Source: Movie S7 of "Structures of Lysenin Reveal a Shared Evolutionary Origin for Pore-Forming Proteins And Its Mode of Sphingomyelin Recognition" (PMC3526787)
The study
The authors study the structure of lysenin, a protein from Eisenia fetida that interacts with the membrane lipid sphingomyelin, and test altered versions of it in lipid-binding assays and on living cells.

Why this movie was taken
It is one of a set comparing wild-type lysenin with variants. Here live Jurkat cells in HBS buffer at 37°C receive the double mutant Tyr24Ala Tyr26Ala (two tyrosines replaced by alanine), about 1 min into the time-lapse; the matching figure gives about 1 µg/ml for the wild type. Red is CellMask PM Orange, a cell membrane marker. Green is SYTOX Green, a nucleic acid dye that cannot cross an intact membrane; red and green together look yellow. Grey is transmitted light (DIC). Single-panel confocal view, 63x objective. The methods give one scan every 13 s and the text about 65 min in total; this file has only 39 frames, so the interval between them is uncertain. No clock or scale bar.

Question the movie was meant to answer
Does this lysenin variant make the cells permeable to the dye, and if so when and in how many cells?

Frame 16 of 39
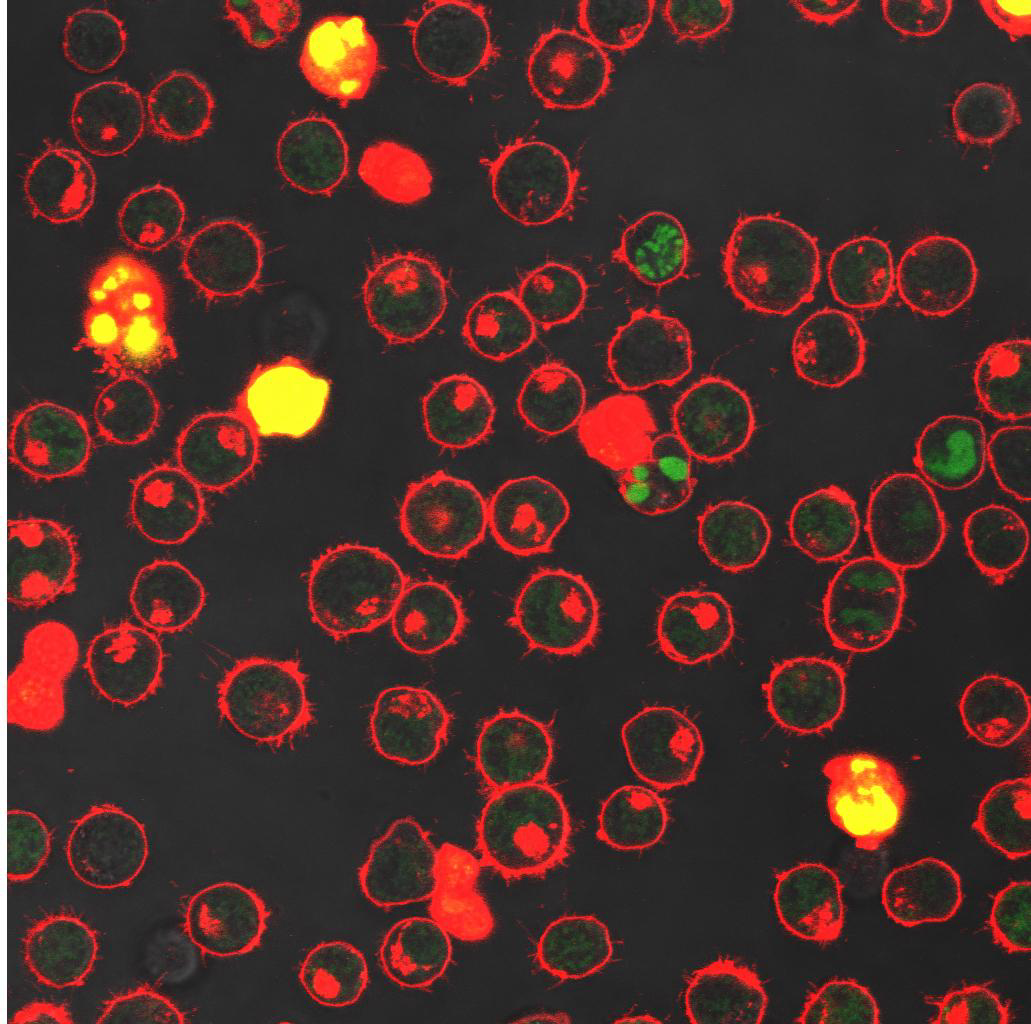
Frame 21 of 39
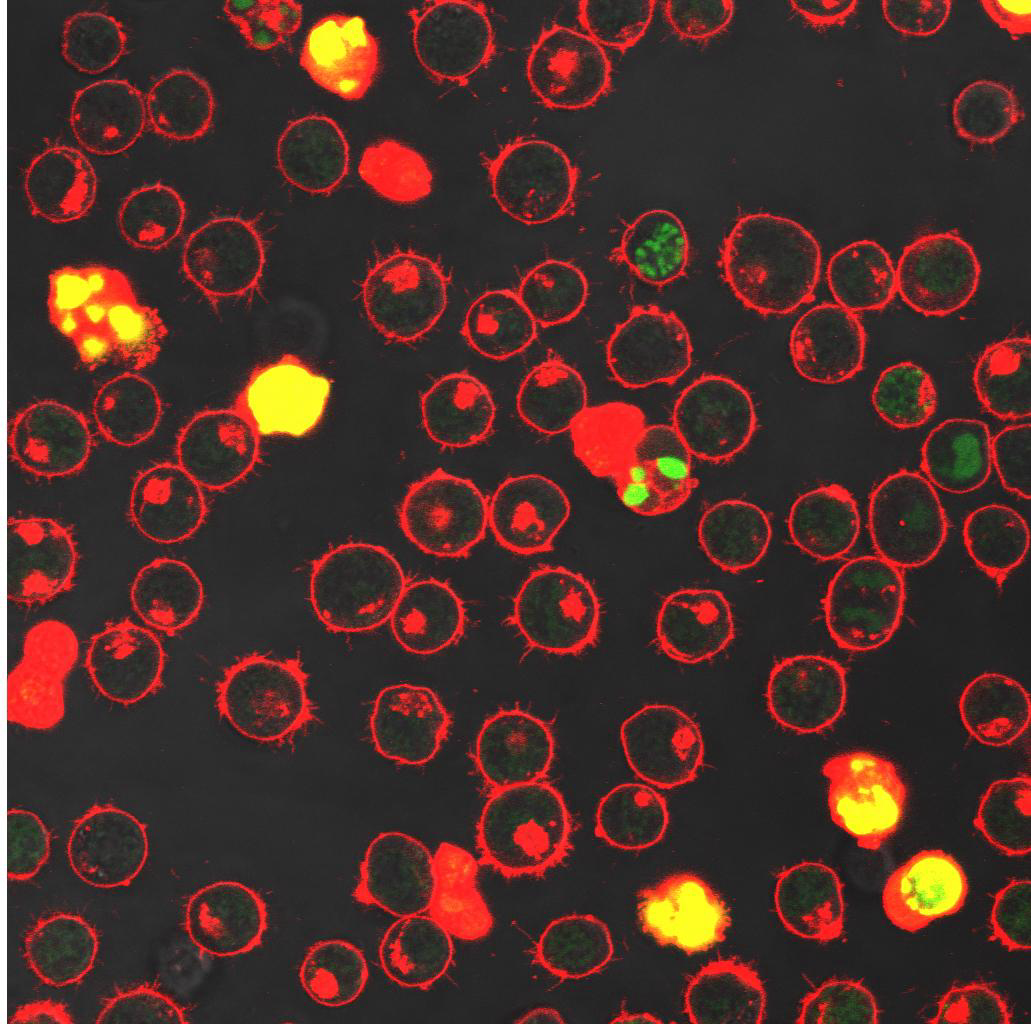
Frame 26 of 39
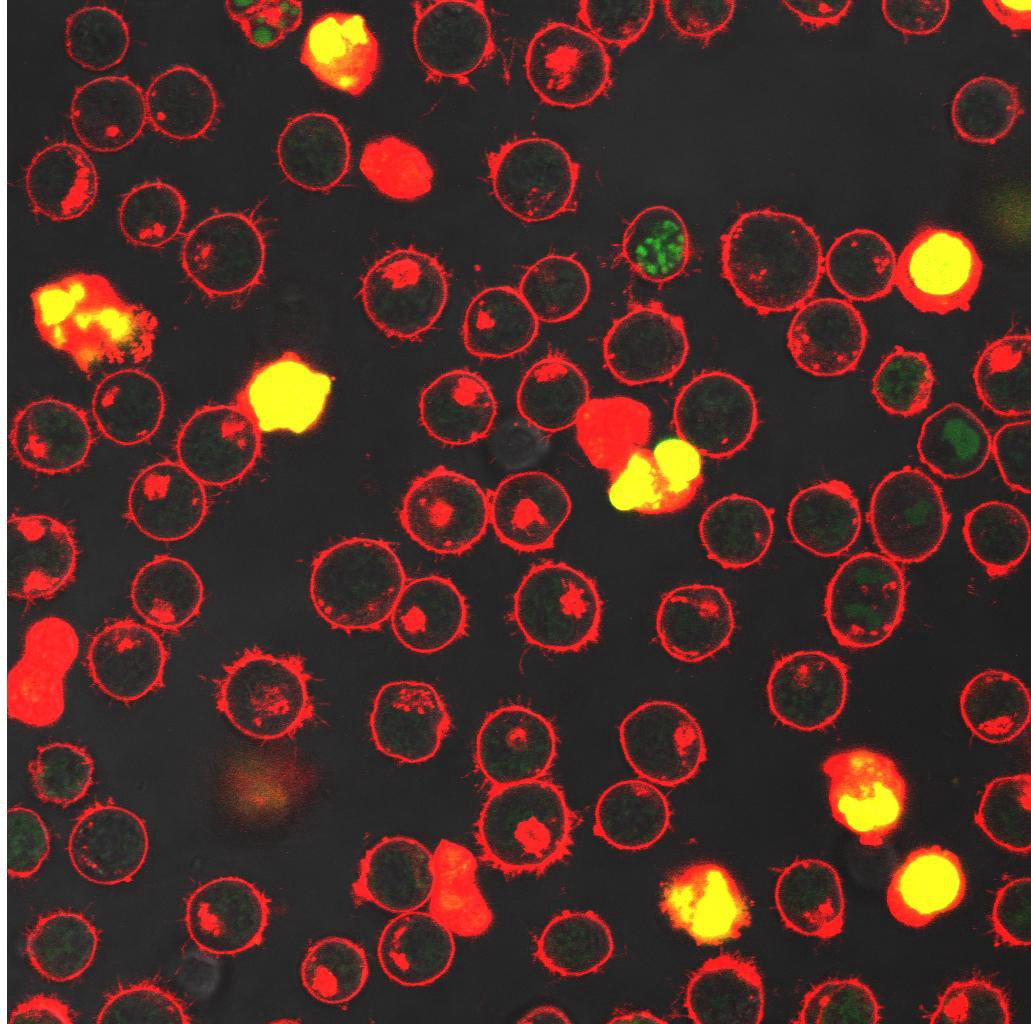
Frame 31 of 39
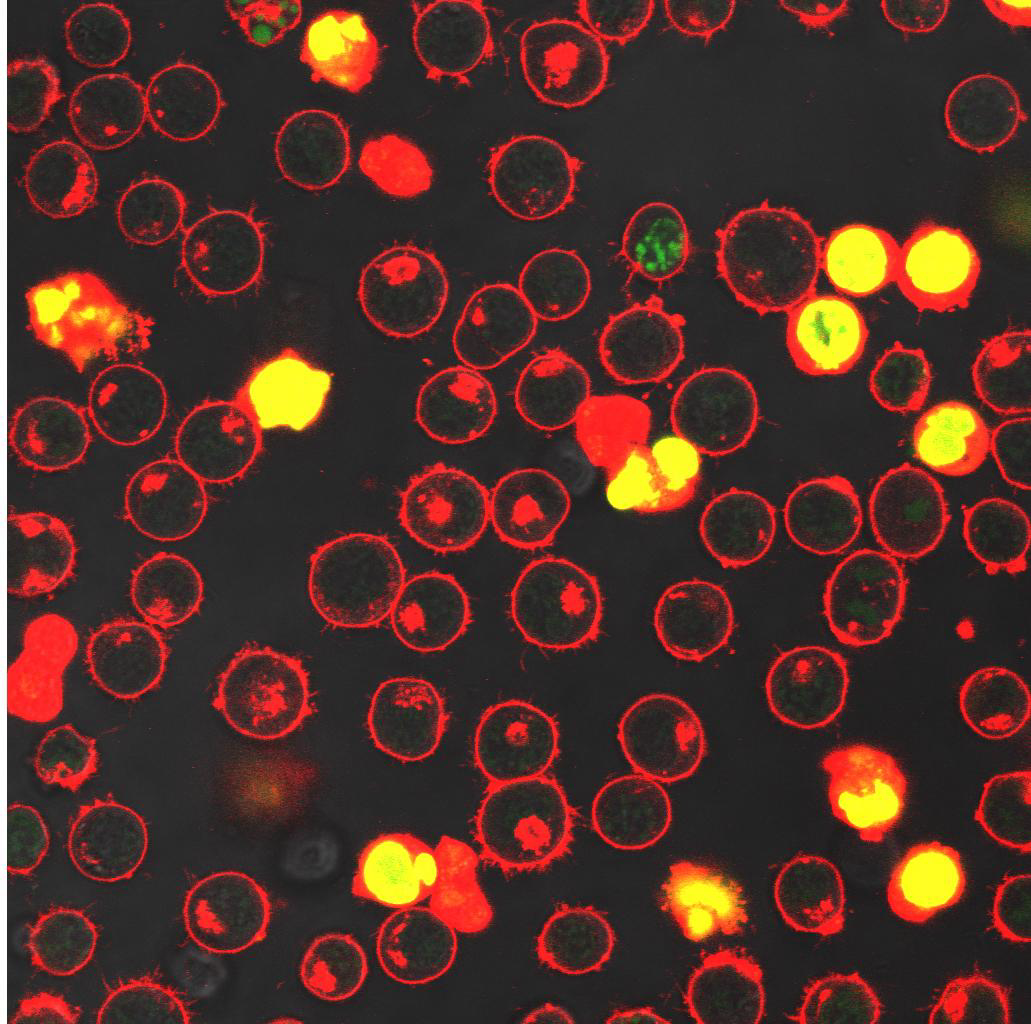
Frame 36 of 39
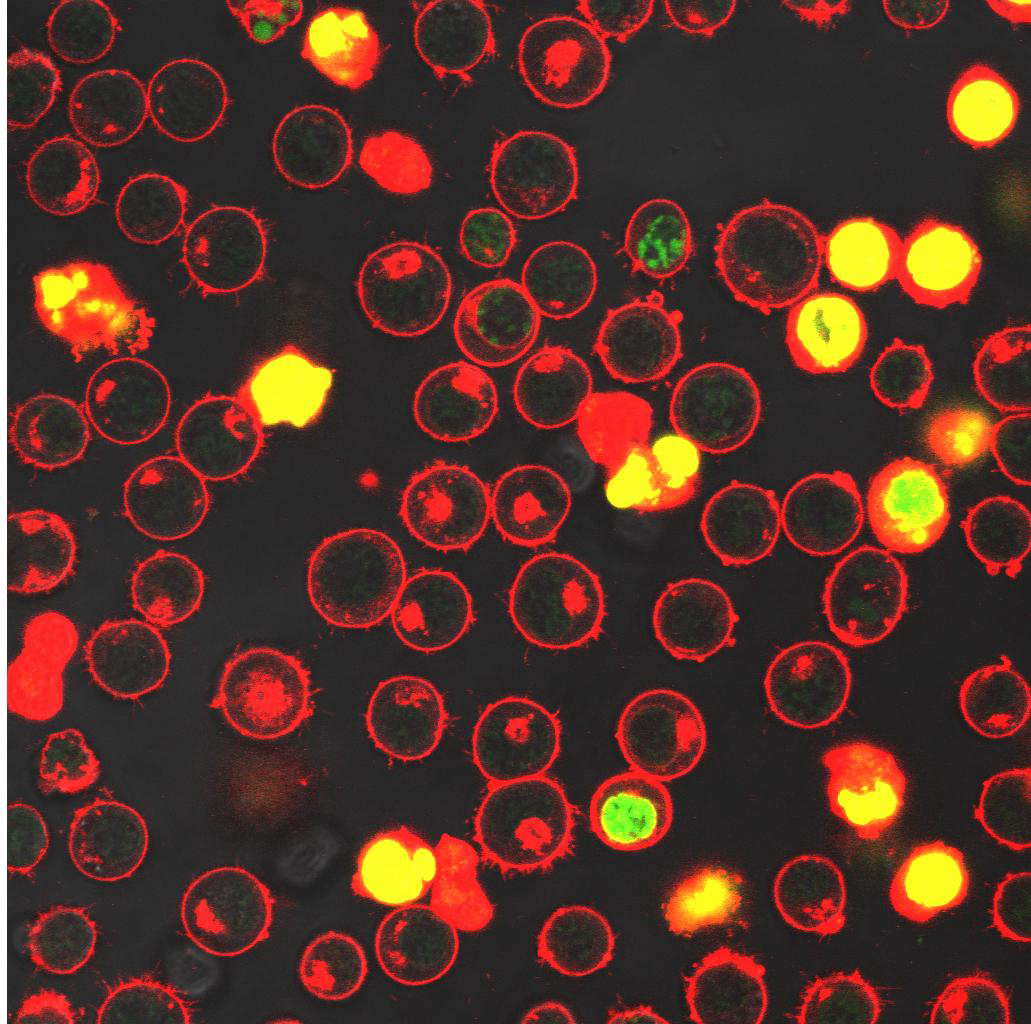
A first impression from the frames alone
The internal CellMask cluster shrinks or disperses several scans before the barrier fails. Seen: in the lower cell of the touching pair, the compact juxtanuclear CellMask cluster shrinks from about frame 18 and is almost gone by frame 29. SYTOX enters only at frame 36. The isolated cell above has a large compact cluster to about frame 20, loses it between frames 22 and 30, and is SYTOX-positive by frame 39. The upper partner keeps its cluster longer, but it flattens into a crescent before failure at frame 37. Surviving neighbours mostly keep a compact cluster. The large cell at the left of the close-up is a partial exception: its clusters break into fine peripheral puncta, yet it excludes dye at frame 39. Inference: endocytic membrane may be consumed by exocytosis during pore repair, be dispersed by ion imbalance or calcium entry, or leave the plane as the cell swells. Loss of the cluster could be an earlier sign of injury than SYTOX.

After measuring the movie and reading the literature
Internal membrane patch sometimes fades before cells leak
In about half of the scored cells attacked by weakened forms of an earthworm toxin (28 of 53), the dye-labelled membrane patch inside the cell shrank by more than half in the imaged plane before the death dye entered, but the other half leaked without that loss and some cells lost the patch without leaking, so it is not a reliable warning of death.

Three tests that would decide this cannot be run: no z-stacks, no untreated field, no organelle marker. The one that could, whether patch loss goes with lysis in this movie, is not significant: 3 of 5 lysing cells lost over half, against 6 of 26 survivors (p=0.13).

Jurkat cells here carry CellMask in the surface membrane and in a patch beside the nucleus, probably endocytosed dye. The claim is that the patch shrinks well before SYTOX enters.

Two of the three named cells do this. The lower cell of the touching pair falls below half its patch at frame 21 and admits SYTOX at 36; the isolated cell above falls below half at 27 and fails at 38. The upper partner keeps its patch (1.04 of baseline) and only flattens it. Of two other lysing cells with a patch, one loses it and one does not. Three survivors lost nearly all of it and still excluded dye when the movie ended, while patches grew or appeared in 7 of 41 survivors.

Other movies show that the sequence occurs, not that it is a rule. Over half was lost before dye entry in 9 of 16 K21A, 7 of 18 E128A and 9 of 14 Q117A cells: 25 of 48, so 23 of 48 leaked without it. Wild-type cells lyse by about frame 4 and keep it, 1 of 21 (images). This suggests that slow attack allows the loss. But within Q117A, cells that lysed later kept more of their patch (rho 0.57, p=0.03), which argues against a simple clock. Toxin addition also disturbed focus at frames 2-4, just when mutant patches fell, and the wild-type control for that is short.

Cause is untested. Swelling alone is too small to lift the patch out of plane: in the isolated cell radius grows about 3 px against a patch about 27 px wide. Rotation remains possible. Evidence for spread into the cytosol is mixed: diffuse red does not rise in the isolated cell, but rises late in both cells of the pair. Insertion into the saturated surface membrane cannot be measured. Endosome exocytosis after wounding is known but calcium-triggered (PMC10667805), and the listed buffer has no calcium.

The passages read score only dye entry, and Figure 4 and the supplement text add no comment on the patch. Verdict: a real in-plane loss before dye entry in about half of the scored cells given weakened toxin. Whether it is injury, and where the membrane goes, is open; it is not a reliable predictor.

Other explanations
The rivals overlap and are not exclusive.
1. The cluster leaves the plane by rotation or rounding, about 40%. For: one optical plane; clusters appear or grow in 7 of 41 survivors; loss is not tied to fate or swelling. Against: in #9 mean radius rises about 3 px against a patch about 27 px wide; #17 and #37 lose it with area ratio 1.04. This speaks against swelling alone, not against rotation.
2. Focus step or mixing at toxin addition, as main cause in the three mutant movies, about 25%. For: visible defocus or shift at frames 2-4, exactly when clusters fall. Against: loss persists to frame 10 in Q117A; wild type does not show it at frame 3. That control is short, since wild-type cells lyse by frame 4. It does not explain the slow losses at frames 20-36 of the main movie.
3. Calcium-triggered exocytosis for repair, about 15%. For: known after membrane wounds. Against: no calcium listed in the buffer; surface gain is unmeasurable because membrane red is saturated.
4. Endosome turnover or decline in a buffer without listed glucose or calcium, about 30%, especially for survivors. For: survivors lose clusters. Against: most survivors keep them (median ratio near 0.9). No untreated field.
5. Bleaching, under 3%: neighbouring patches stay bright.

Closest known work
Nearest opened: PMC10667805 (passages): streptolysin O and focal wounds trigger calcium-dependent exocytosis of early endosomes, with loss of labelled endosomes. Same: labelled internal membrane is lost after membrane injury. Differs: identified compartment, calcium required, other toxin and cells, tied to repair. Left as new: only the timing of an in-plane loss before SYTOX entry, in some Jurkat cells given lysenin variants, in a buffer with no listed calcium; not the idea.
PMC7914786 (opened, passages): lysenin causes calcium entry and annexin A2 cycling in U937/THP-1 cells in 2.5 mM calcium; no match for endosome, lysosome or swelling.
PMC6024578 (opened, passages): review of calcium-triggered lysosome exocytosis and endocytic pore removal.
Not opened (abstract only): PMC10161044, early endosome exocytosis at endothelial wounds; PMC7168647, leukotoxin in Jurkat endocytic pathways.
Eight word searches returned no report of CellMask patch loss before SYTOX entry with lysenin.

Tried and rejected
Automatic circle detection found only 21 cells, so main-movie seeds were placed by hand. Swelling as sufficient cause: rejected (losses at area ratio 1.04; no within-movie correlation). Swelling as predictor of lysis in the main movie: no difference (p=0.34). 'More time, more loss' within a movie: not supported, the sign is reversed in Q117A. Redistribution into cytosolic haze: mixed. Interior mean red falls in #9 (58 to 16) with median 13 to 9, and likewise in #17 and #22; but median red rises late in #19 (4 to 16) and #6 (5 to 26) before SYTOX, which could be haze or early dye entry. Cells whose contour failed the edge check were dropped; the lag and swelling correlations of a check lacked that check and are weak evidence. Late arrivals viewed by eye: two kept internal puncta until SYTOX at frames 21 and 29.

